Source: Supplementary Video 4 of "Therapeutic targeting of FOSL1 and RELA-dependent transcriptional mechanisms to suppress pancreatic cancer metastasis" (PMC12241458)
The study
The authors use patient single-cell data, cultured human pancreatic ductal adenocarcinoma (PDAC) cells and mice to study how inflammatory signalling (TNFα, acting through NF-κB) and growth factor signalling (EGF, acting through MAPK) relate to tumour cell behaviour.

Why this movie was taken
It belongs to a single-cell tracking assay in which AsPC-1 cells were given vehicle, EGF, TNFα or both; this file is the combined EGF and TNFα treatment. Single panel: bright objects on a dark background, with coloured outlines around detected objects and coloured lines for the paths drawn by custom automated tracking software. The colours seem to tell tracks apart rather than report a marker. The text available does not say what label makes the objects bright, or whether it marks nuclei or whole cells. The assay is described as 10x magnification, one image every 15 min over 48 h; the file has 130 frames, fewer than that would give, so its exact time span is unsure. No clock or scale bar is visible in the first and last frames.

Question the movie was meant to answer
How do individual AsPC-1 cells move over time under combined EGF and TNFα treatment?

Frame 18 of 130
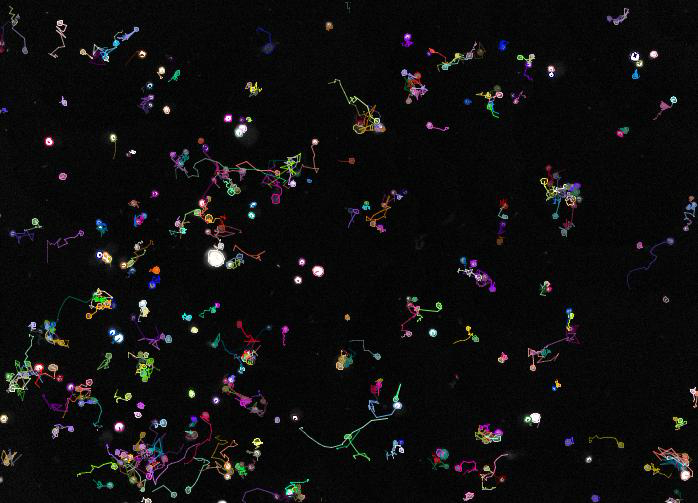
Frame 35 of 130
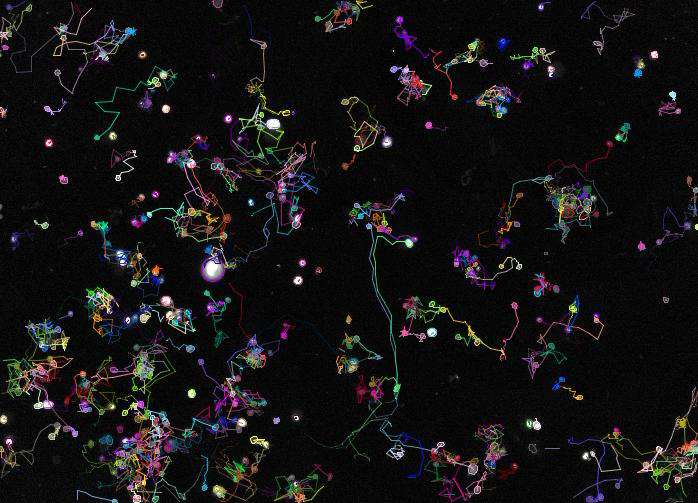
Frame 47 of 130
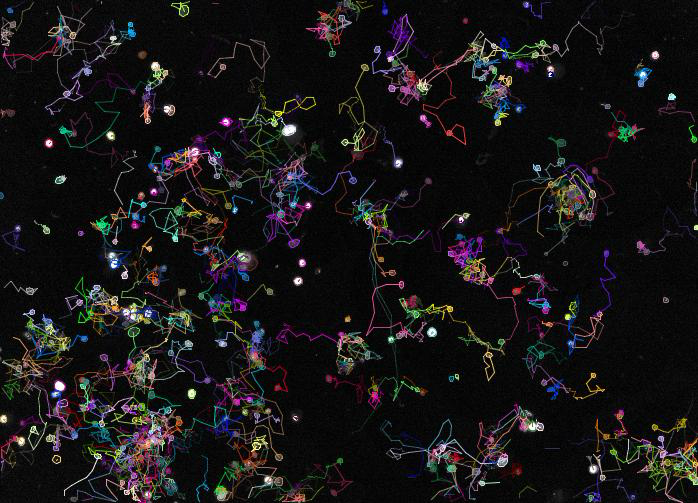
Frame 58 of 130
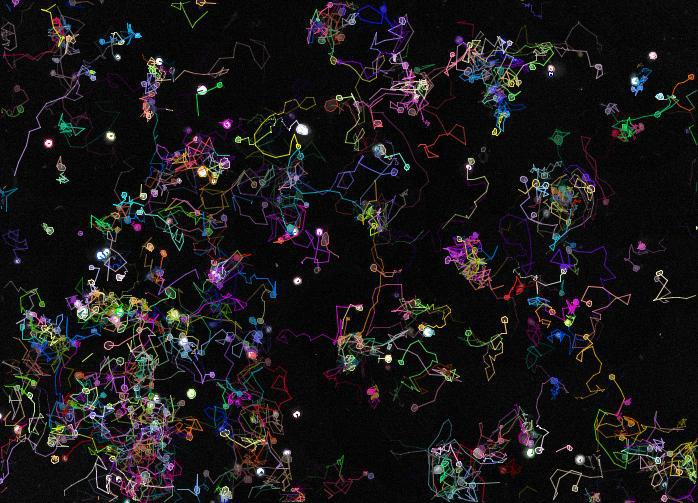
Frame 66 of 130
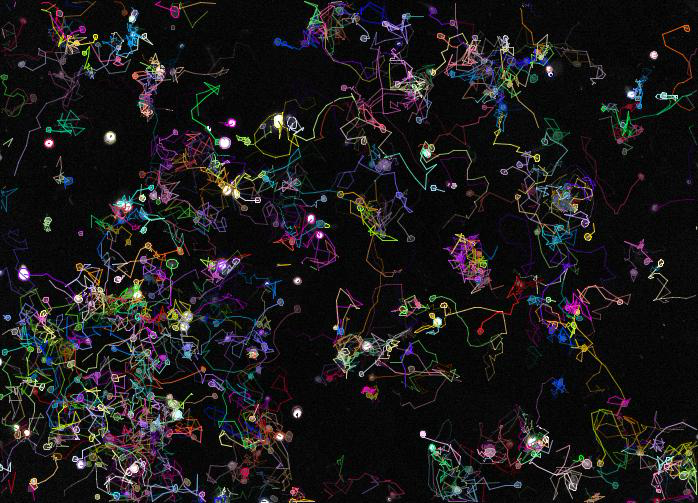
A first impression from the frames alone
Bright, otherwise still bodies start moving when a dim crawling cell contacts them, as if picked up as cargo. Seen: isolated bright bodies hold one site for tens of frames, then leave within a few frames of a dimmer cell arriving and travel with it. Nearby bright bodies that are not touched stay put, which argues against stage drift and uniform flow. The earlier notes count shifts in about half of frames with a close neighbour against about 6% without one. Inference: live tumour cells adhere to rounded, poorly attached or dying cells and carry them. If so, the tracker credits passengers with motility, and a treatment that raises either death or crawling would inflate the measured speed. The background does not mention this. Caution: bright bodies in crowded areas could move by themselves and simply have neighbours more often.

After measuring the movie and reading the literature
Some still bodies move when crawling cells arrive
In a film of treated pancreatic cancer cells, a handful of bright nuclei that had not moved for many frames set off when a crawling neighbour arrived, and most of these then travelled beside it, but the large majority of arrivals left the body where it was.

First, what the claim needs and lacks. Showing cargo transport needs membranes or phase contrast and a viability dye; the movies have only a nuclear dye. Showing bias in speed needs the untouched tracks. Neither could be done. A test for a partner along the path found none beyond the shifted null (0.57 v 0.67).

What is seen is narrower. Five compact bright nuclei in open space, still for many frames, set off as a dimmer nucleus reaches them. In four of the five the body then stays beside a dim cell; in the fifth the touching cell leaves the other way. Untouched neighbours stay put, and common drift is at most about a pixel per frame. The motion is therefore real and local.

The link with arrival is present but weak. At a site empty for three frames, 4 of 25 arrivals within 12 px are followed by departure, against 11 of 566 windows without arrival; shuffling within bodies expects 0.42 (p=0.0002; other radii p=0.001-0.016). Windows overlap and radii are uncorrected. Against it, 21 of 25 arrivals do nothing, one body had seven flagged arrivals before it left, and mere presence of a neighbour predicts nothing within bodies (p=0.39; three of four wider versions also null). One body leaves with no visible partner.

The arrival excess repeats in 1 of 5 other movies, BxPC-3 with both factors (4/14 v 20/281, p=0.003). There, advancing fronts sweep several of the bodies, one flagged case shows no clear contact, and at least three sites move alone. L3.6pl with both factors (p=0.13) and the AsPC-1 vehicle, EGF and TNFa movies show no significant excess; the AsPC-1 controls contain mostly live dividing nuclei and few arrivals. Treatment dependence is untested.

The likeliest cause, inferred at about 60%, is that rounded, weakly attached or dying cells stick to or are pushed by crawling ones. Self-movement of live rounded cells and coincidence remain open.

The paper reports speeds and tracks only (text a check, Fig. 2 a check, Fig. S2 a check, Methods). I found no filter for bright or dead objects, though part of the Methods was unreadable. Fig. 4C, 6A and S3 were not opened. Passengers may enter the speed data, but how many, and whether it matters, was not measured.

The nearest paper opened shows crawling Dictyostelium carrying off still beads in 24 of 44 collisions (PMC6364505). What is left as new is the case: carcinoma cells apparently doing this in a motility assay.

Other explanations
(1) Contact or spontaneous self-movement of live rounded cells: about 20%. For: (672,97) here and at least 3 BxPC-3 sites move alone. Against: side-by-side travel in 4 of 5 clean cases. (2) Coincidence from crowding: about 15%. For: any-neighbour test p=0.39, small numbers, overlapping windows. Against: within-body arrival excess and events in empty areas. (3) Early engulfment: a variant of the best explanation, not separable; about 5% as the main cause. (4) Drift, flow or tracker colour switches: excluded as the cause for the clean cases, since the pixel bodies themselves move while neighbours stay; colour swaps do occur.

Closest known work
PMC6364505 (opened): stationary beads are picked up on contact by crawling Dictyostelium in 24 of 44 collisions; the rest stay. Same: still cargo, start on contact, only part of contacts succeed. Differs: amoeba and beads; here carcinoma cells with bright nuclei, 4 of 25 arrivals. Abstract only, not opened: PMC3312890 (astrocytes collect and engulf dead cells), PMC13522565 (zebrafish epithelium exerts force on apoptotic targets). Left as new: only the case, carcinoma cells in a nuclear-dye motility assay; no search hit described it, which is a limited search.

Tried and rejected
Min-channel dim-cell detector fired on track vertices; replaced by luminance opening checked by overlay. Any-neighbour tests are confounded by crowding. Companion-along-path test: main 0.57 v 0.67 (p=0.28), vehicle 0.45 v 0.72 (p=0.0007), EGF 0.24 v 0.46 (p=0.001), TNFa 0.44 v 0.55 (p=0.36): none supports co-travel and two go the other way; the shifted null includes later, denser frames, so I treat it as uninformative, not as support. A within-body excess in the EGF movie (3-4 of 5 v 1.2-3.0) rests on 5 events, is absent in checks, and is not used. Long-still runs in AsPC-1 controls were mostly divisions or colony shifts by eye. One 'no arrival' departure here was a missed contact (296,413); (534,420) was not viewed. Not run: viability, phase contrast, two-colour mixing (no data), and the bias on speed (tracks burned into the image). Main file differs from its AsPC-1 partners in size, frame count and starting density, 249 against 60-87 detections.

